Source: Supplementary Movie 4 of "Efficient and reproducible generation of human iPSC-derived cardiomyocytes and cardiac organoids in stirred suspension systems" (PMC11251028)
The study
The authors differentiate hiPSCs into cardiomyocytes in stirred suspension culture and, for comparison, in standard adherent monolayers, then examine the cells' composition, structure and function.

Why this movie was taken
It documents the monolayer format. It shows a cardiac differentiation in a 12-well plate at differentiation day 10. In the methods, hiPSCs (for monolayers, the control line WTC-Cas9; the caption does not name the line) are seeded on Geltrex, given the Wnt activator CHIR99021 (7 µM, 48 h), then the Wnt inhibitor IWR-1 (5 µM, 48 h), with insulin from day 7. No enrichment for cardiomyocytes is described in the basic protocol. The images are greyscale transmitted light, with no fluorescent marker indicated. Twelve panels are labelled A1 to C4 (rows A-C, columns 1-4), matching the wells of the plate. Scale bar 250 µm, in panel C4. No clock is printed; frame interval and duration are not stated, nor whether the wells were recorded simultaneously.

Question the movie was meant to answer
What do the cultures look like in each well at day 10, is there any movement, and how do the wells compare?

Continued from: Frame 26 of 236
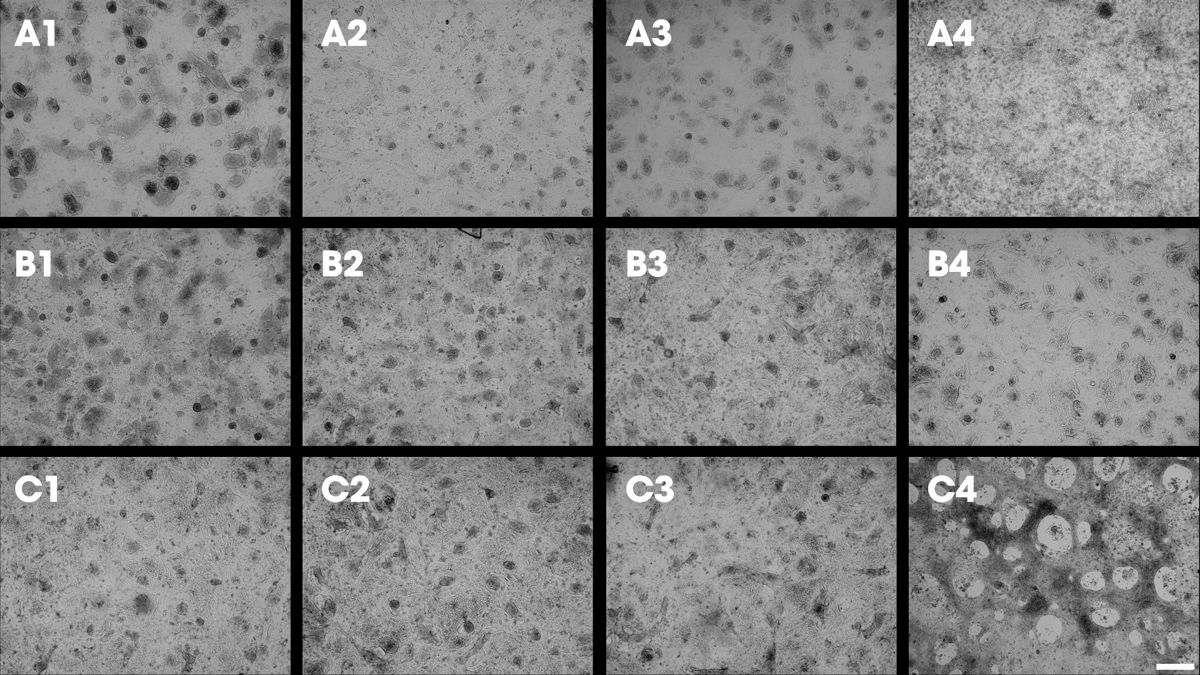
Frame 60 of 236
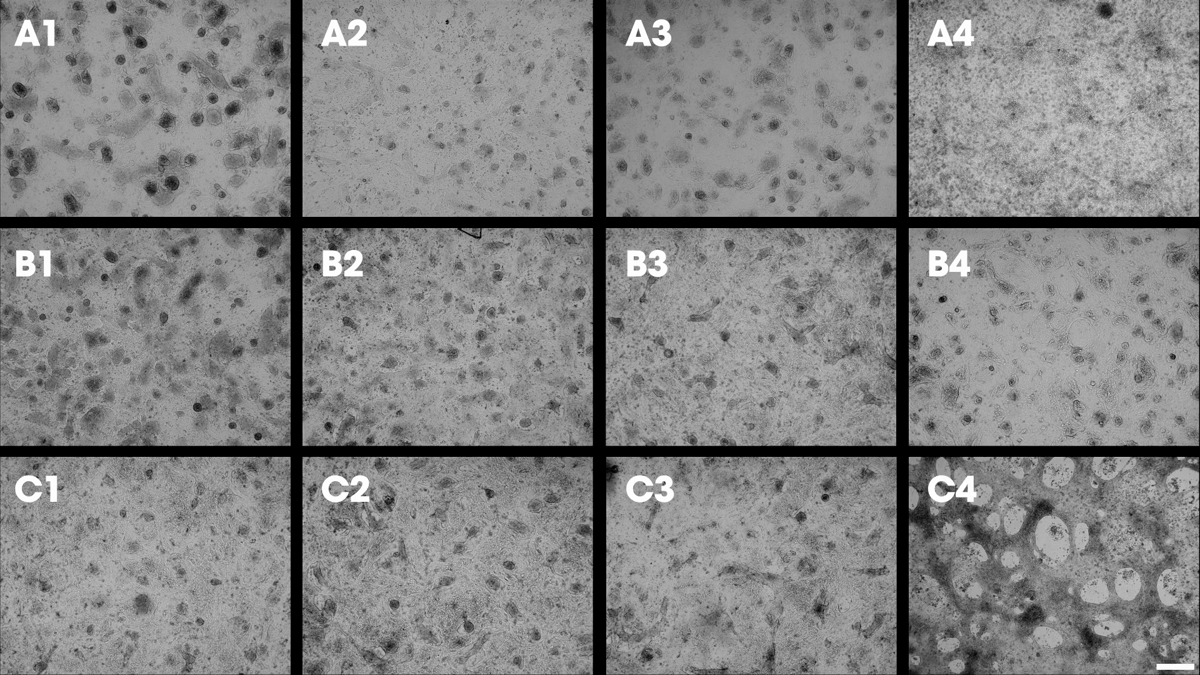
The C4 sheet keeps beating without lasting change. The same openings deform and recover in every cycle, so the connections between cells and to the matrix survive repeated loading. In the latest beat, tissue around the central opening shortens first, near frames 50 to 52; knots near the bottom thicken and the lower openings flatten by frame 54. By frame 60 the central opening is tall again while a lower one stays flattened, consistent with staggered release. This order favours excitation reaching the upper tissue first, though stiffness or calcium handling could differ between regions. The cycle lengthens from about 12 to about 14 or 15 frames after frame 40.

The A4 layer beats a second time. A front again starts at its right edge, at frames 54 to 56, and sweeps left by frame 61, about 48 frames after the first. A second wave along the same path makes this a coupled, rhythmic layer.

Clumps in A1, B1, B2, B3 and row C darken abruptly, stay dark for about 13 to 17 frames and recover more slowly, neighbours often together but distant ones independently. That time course fits separate islands of contractile cells.

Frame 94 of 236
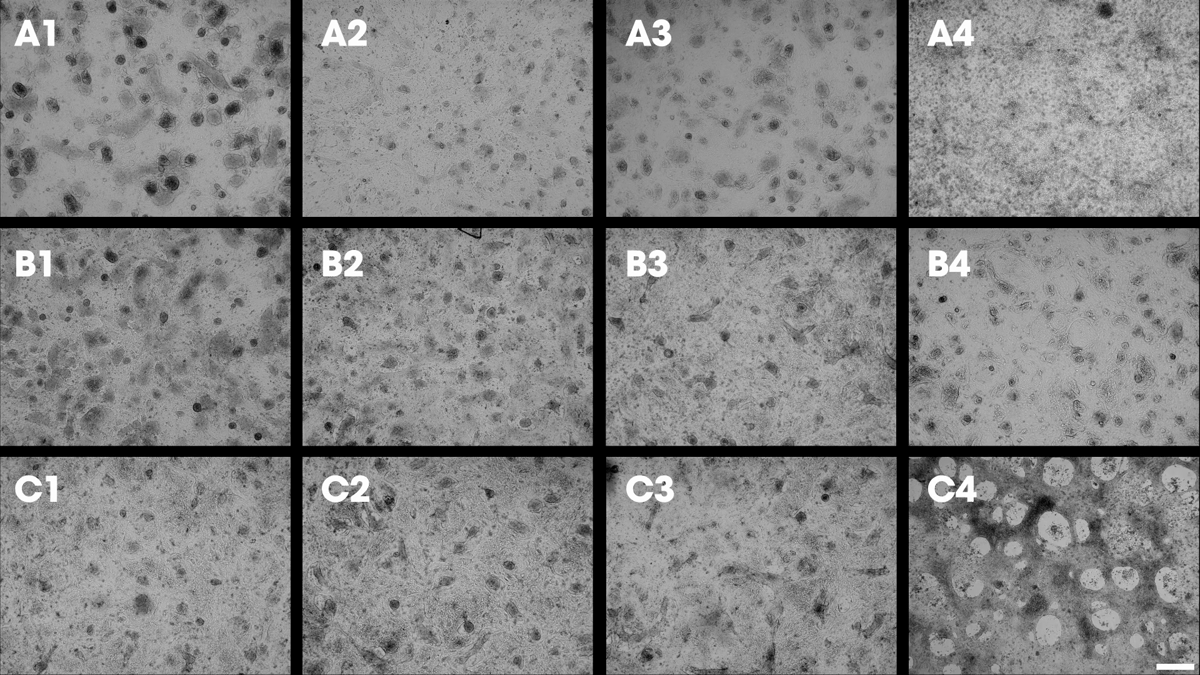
The C4 sheet keeps beating with no lasting remodelling: the same openings, bands and dense knots persist, so its junctions and matrix anchors withstand the repeated load. The latest full cycle shows the order within a beat. The cells left of and above the central opening thicken as that opening rounds up; the lower tissue then shortens, flattening its openings, before the upper region releases and the central opening becomes tall again while the lower tissue recovers last. By frame 94 the opening has rounded and the tissue beside it has darkened while the lower openings remain tall, so the next contraction is starting.

Excitation probably reaches the upper cells first, though a delay in mechanical response could look similar. Cycles here last about 14 frames, against about 12 at the start.

The A4 layer relaxes slowly by about frame 75 and then rests, with no new wave, so it fires far less often than C4. In C1, C2, B2 and C3, many clumps darken and recover again at their own times. Islands in C1 and B3 repeat every 32 to 34 frames, those in B2 and C2 about every 42. A2, A3 and B4 stay still.

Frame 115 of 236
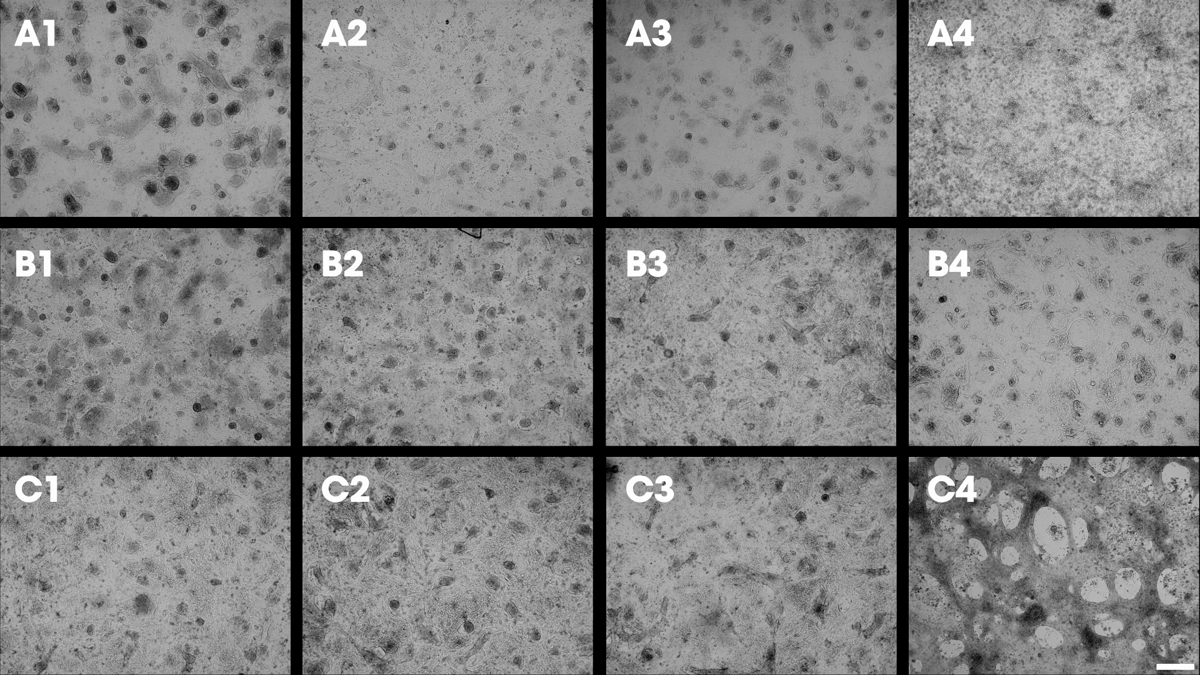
The C4 sheet completes another beat with the upper tissue shortening first and the lower tissue following. The tall central opening shortens from frame 105 and is round by frame 107, as cells left of and above it thicken while the lower openings stay tall; those flatten by frame 110, as a knot between them darkens. The repeated order favours excitation reaching the upper cells first, though slower force development below remains possible.

Release follows the same order. By frame 115 the upper tissue has thinned, while the lower openings are still flattened and a bottom-left patch is dark, so late-contracting cells probably stretch their relaxed neighbours. The tallest central opening therefore marks staggered release, not rest. Similar states at frames 94 and 108 give a cycle of about 14 frames, slower than at the start.

The A4 layer beats a third time: a front starts at its right edge at frames 102 to 104 and reaches the left by 109, again 48 frames after the last. Equal intervals along the same path point to a single stable pacemaker site beyond that edge. Clumps in A1, B3 and row C also darken in turn. A2, A3 and B4 stay still.

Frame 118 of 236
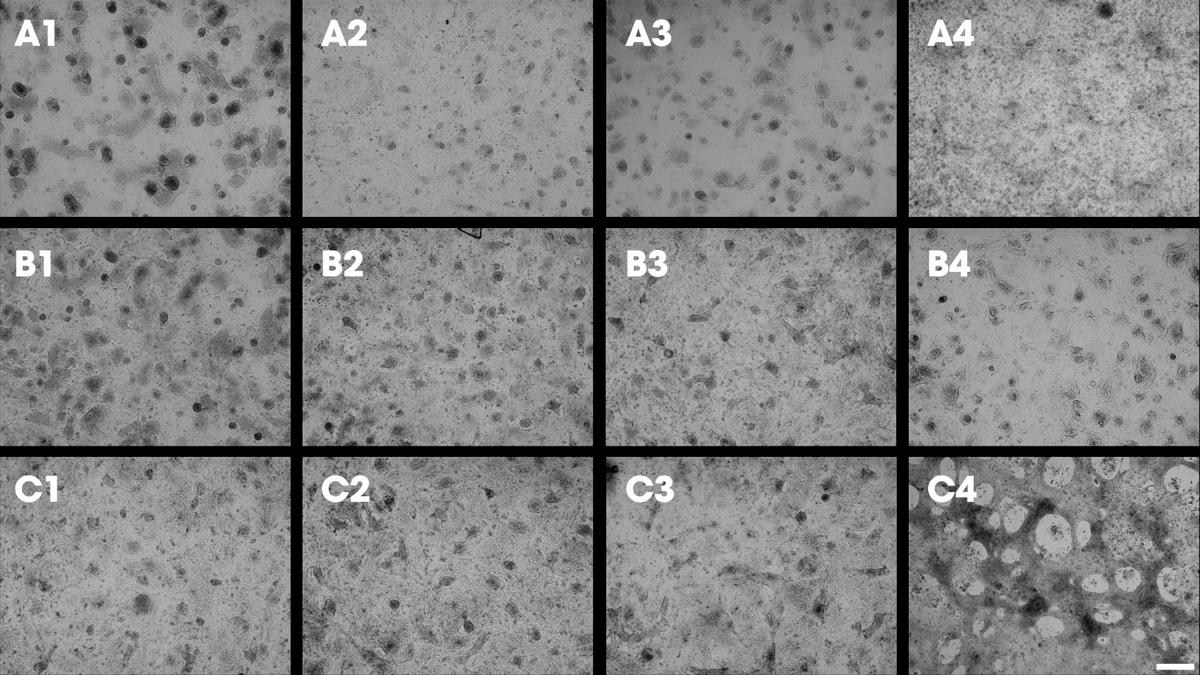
The lower tissue of C4 shortens in the last step: its openings flatten and the knots near the bottom darken, while the central opening is already round and the tissue to its upper left already dense. This matches the order of earlier beats, with the upper cells thickening first and the lower cells following, probably as excitation spreads or force develops later there.

The preceding jump is not a contraction. In one step, from frame 115 to 116, the tall central opening becomes round and the tissue beside it thickens, skipping the intermediate shapes every beat passes through. The A4 layer drops from contracted to rested at the same moment, although it normally relaxes over tens of frames. A3 dims and then brightens two frames later, as at the movie's start, and frames 116 to 118 match frames 1 to 3. The clip has therefore restarted, and later beats that repeat it should not count as independent evidence of rhythm or endurance.

The few spots that darken in C2 and C3 in the last step are the same ones as at frame 3. A2 and B4 stay still.

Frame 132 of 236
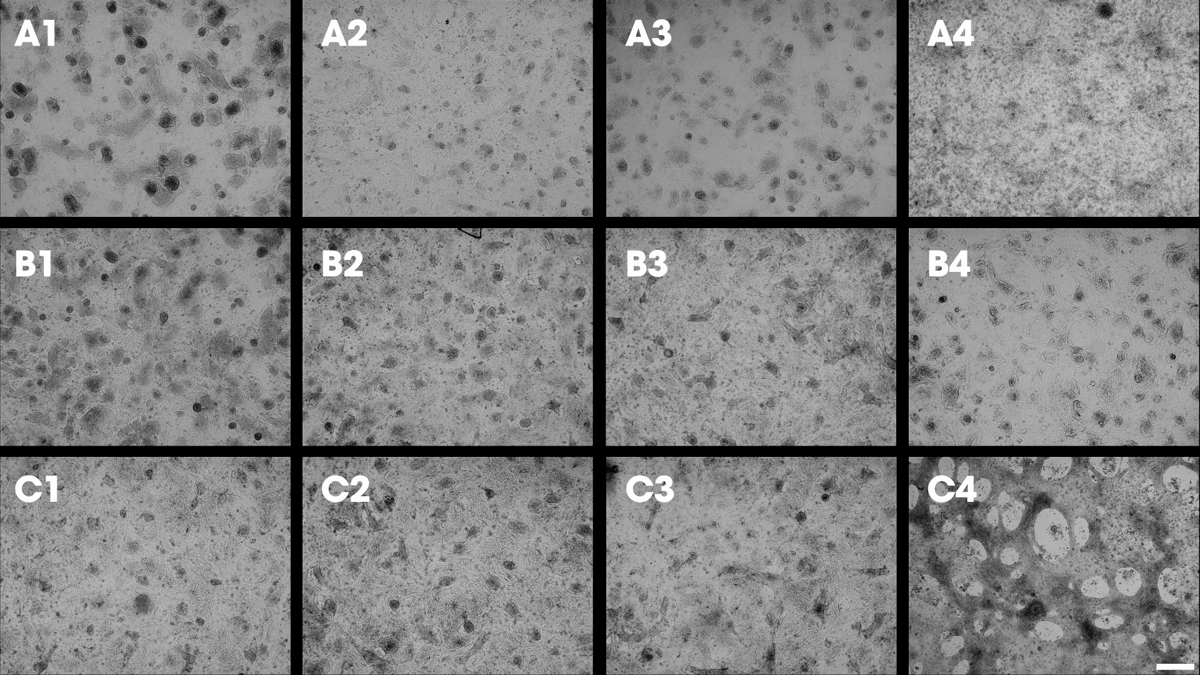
The C4 sheet releases one contraction, makes another and begins to relax again. The upper tissue lets go first: the central opening is tall and tilted by frame 123, while the lower openings regain height only by frame 125. By frame 127 the central opening has shortened and rounded beside dense tissue, and by frame 130 the lower openings have flattened and the bottom knots have darkened. At frame 132 the central opening is tall again, but the lower tissue is still shortened.

This is the same order as before, consistent with excitation and then calcium removal occurring earlier in the upper cells. It is not new evidence: the states fall 115 frames after the matching ones at frames 8, 11, 15 and 17, so this is the same recorded beat shown again.

The A4 wave is replayed too. It starts at the right edge by frame 123 and crosses to the left by frame 128, while C4 moves from release into its next contraction, so the two wells keep unrelated rhythms. Clumps in B1, B2, B3 and row C darken locally, as in the first showing. A2, A3 and B4 do not shorten.

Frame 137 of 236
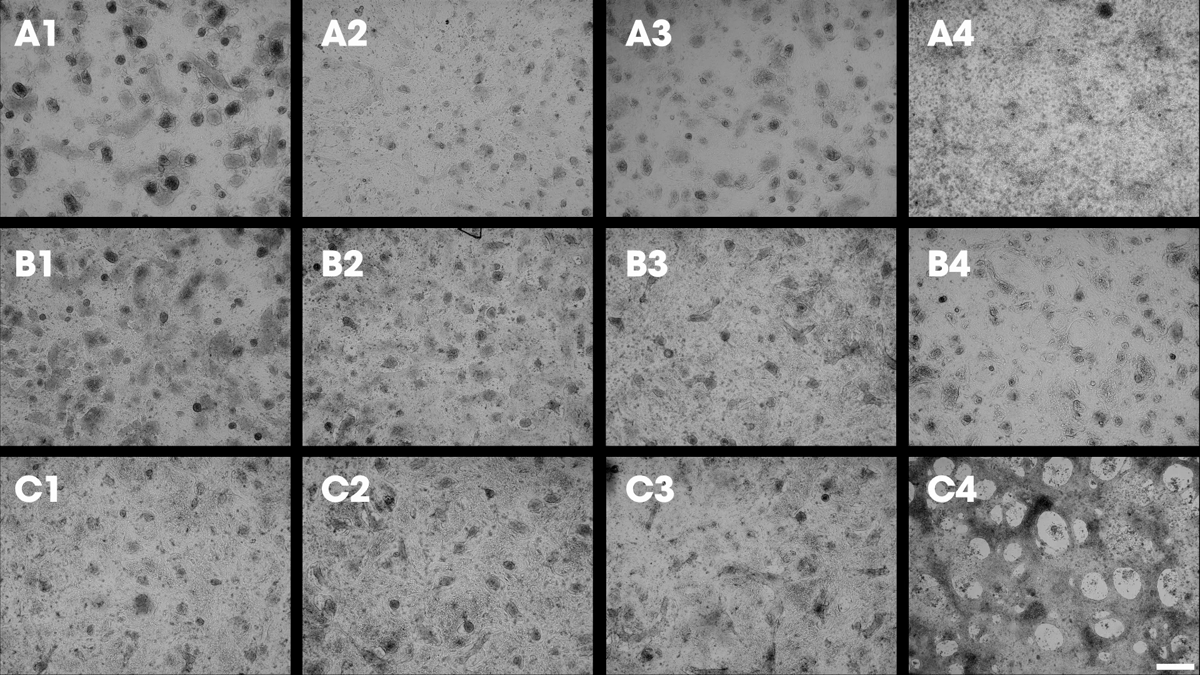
The lower C4 tissue finishes relaxing just before the upper region starts its next beat, so the sheet as a whole has little shared rest. Up to frame 135 the lower openings stay partly flattened. By frame 137 they have regained most of their height and the bottom knots have faded, as expected when calcium falls and myosin releases actin. Over the last two steps the tall central opening shortens and rounds beside dense, compact tissue at its upper left, which marked early shortening in previous cycles. That is about twelve frames after the same change near frame 125.

The lag between regions takes up about half of each cycle. Slow, winding conduction around the openings, weak coupling or slower force development below could explain it. With no frame interval, its speed cannot be calculated.

The sequence repeats frames 17 to 22 and adds no independent beat. In the same frames the A4 layer is only starting to relax from its slower beat, and single clumps in C3, B3 and C2 darken out of step with C4. A2, A3 and B4 do not shorten.

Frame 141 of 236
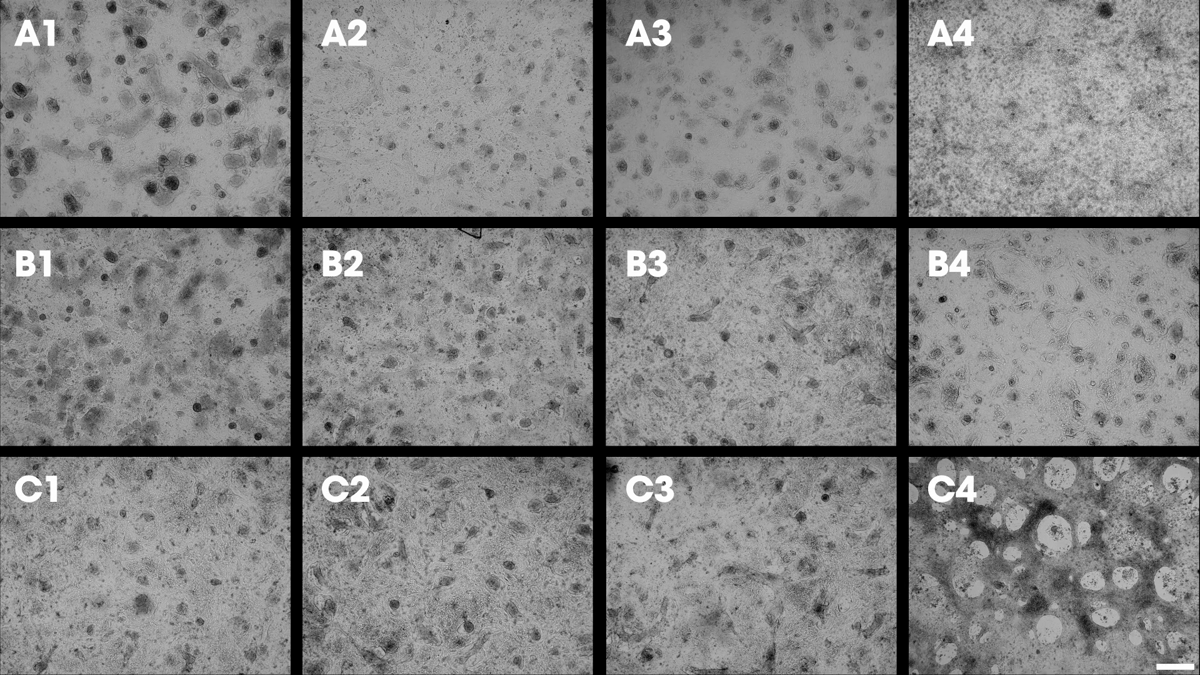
The C4 sheet carries the beat begun around the central opening into its lower tissue, and for a time both regions are shortened together. The cells left of the opening thicken into a broader dense band by frame 139; the openings to the lower right then flatten by frame 140, beside a knot near the bottom that darkens. The lowest opening is still round at frame 141, so the contraction is still on its way down. The first and last steps repeat a video frame, so they show no pause.

The regions therefore overlap in time and do not contract in strict turn. Excitation probably reaches the lower cells while calcium is still high above, so both pull on the same network; slower force build-up below would look similar.

The sequence repeats frames 22 to 26, so it is not an extra beat. Meanwhile the A4 layer is relaxing and a few clumps in C2, B1, B3 and C3 darken on their own. B4, in the neighbouring well, does not shorten.

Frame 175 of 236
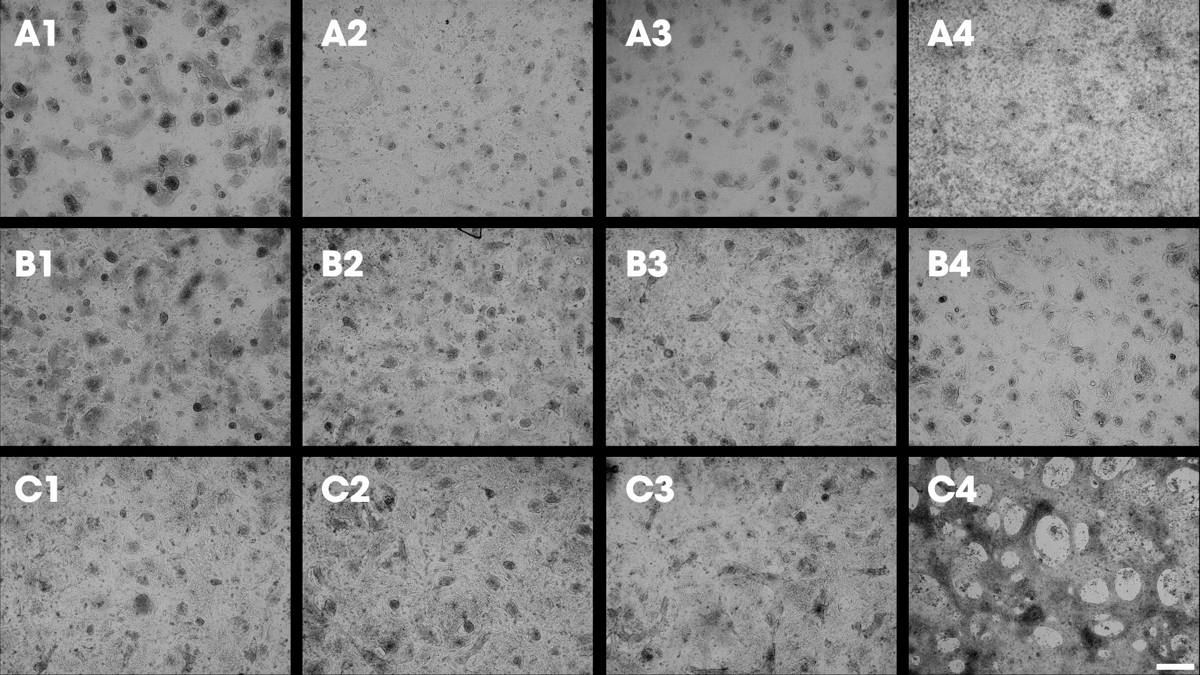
The C4 sheet runs through the same beats again, with the same openings, bands and knots returning. In the last cycle, the tall central opening has shortened by frame 165 beside dense tissue at its upper left. The lower openings then flatten between frames 166 and 170 as the bottom knots darken. By frame 175 the central opening is tall again, while the lower tissue is only partly released.

Tissue at the far left edge also darkens late, around frames 170 to 175, as the band nearer the central opening fades, and a patch at the bottom left is dark at frames 172 to 175. The shortening thus passes through the field from its upper part toward its lower and left edges; excitation or force could develop later there, and late darkening could also be passive bunching.

Frame 175 matches frame 60, 115 frames earlier, so this is replay and adds no evidence of endurance. The A4 wave is replayed as well, starting at its right edge by frame 171, and many clumps in B1, B2, B3 and row C darken and recover at separate times. A2, A3 and B4 do not shorten.

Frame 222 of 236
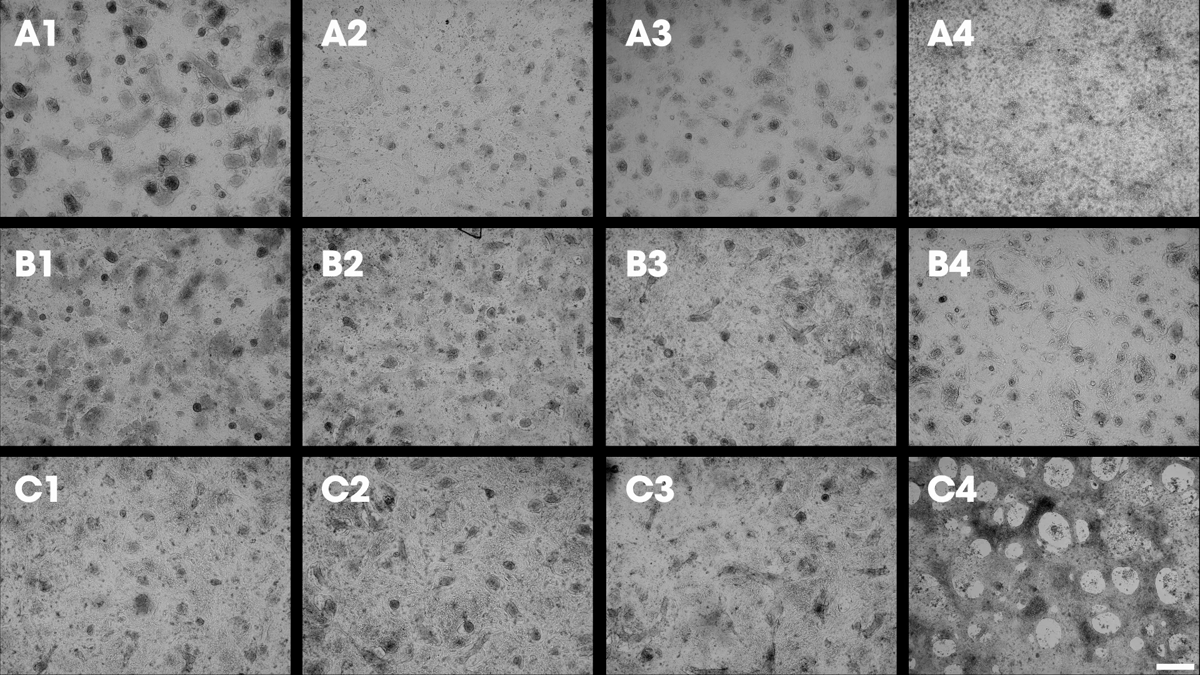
The C4 sheet is still beating, and its openings, bands and dense knots show no lasting change from frame 175. The last cycle separates the regions clearly. By frame 209 the cells beside the central opening have thickened as it shortens, and from frame 211 the lower openings flatten. Tissue toward the far left edge is darkest around frames 211 to 215, then fades by frame 217 as the central opening lengthens. Shortening again passes from the upper tissue to the lower and left tissue. By frame 222 the early cells are dense again while the lower openings remain tall, so another beat is starting. The states match those 115 frames earlier, so this is replay.

The other wells differ in how their contractile cells are connected. A4 beats as one thin layer, with its next wave starting at the right edge by frame 219. In A1, B1, B2, B3, C1, C2 and C3, clumps darken and recover as separate islands: sites closer than about 0.15 mm often fire together, but distant ones do not. Poor coupling between islands would explain this. A2, A3 and B4 show no such events; they may lack cardiomyocytes, hold quiet ones, or beat too rarely to be caught.

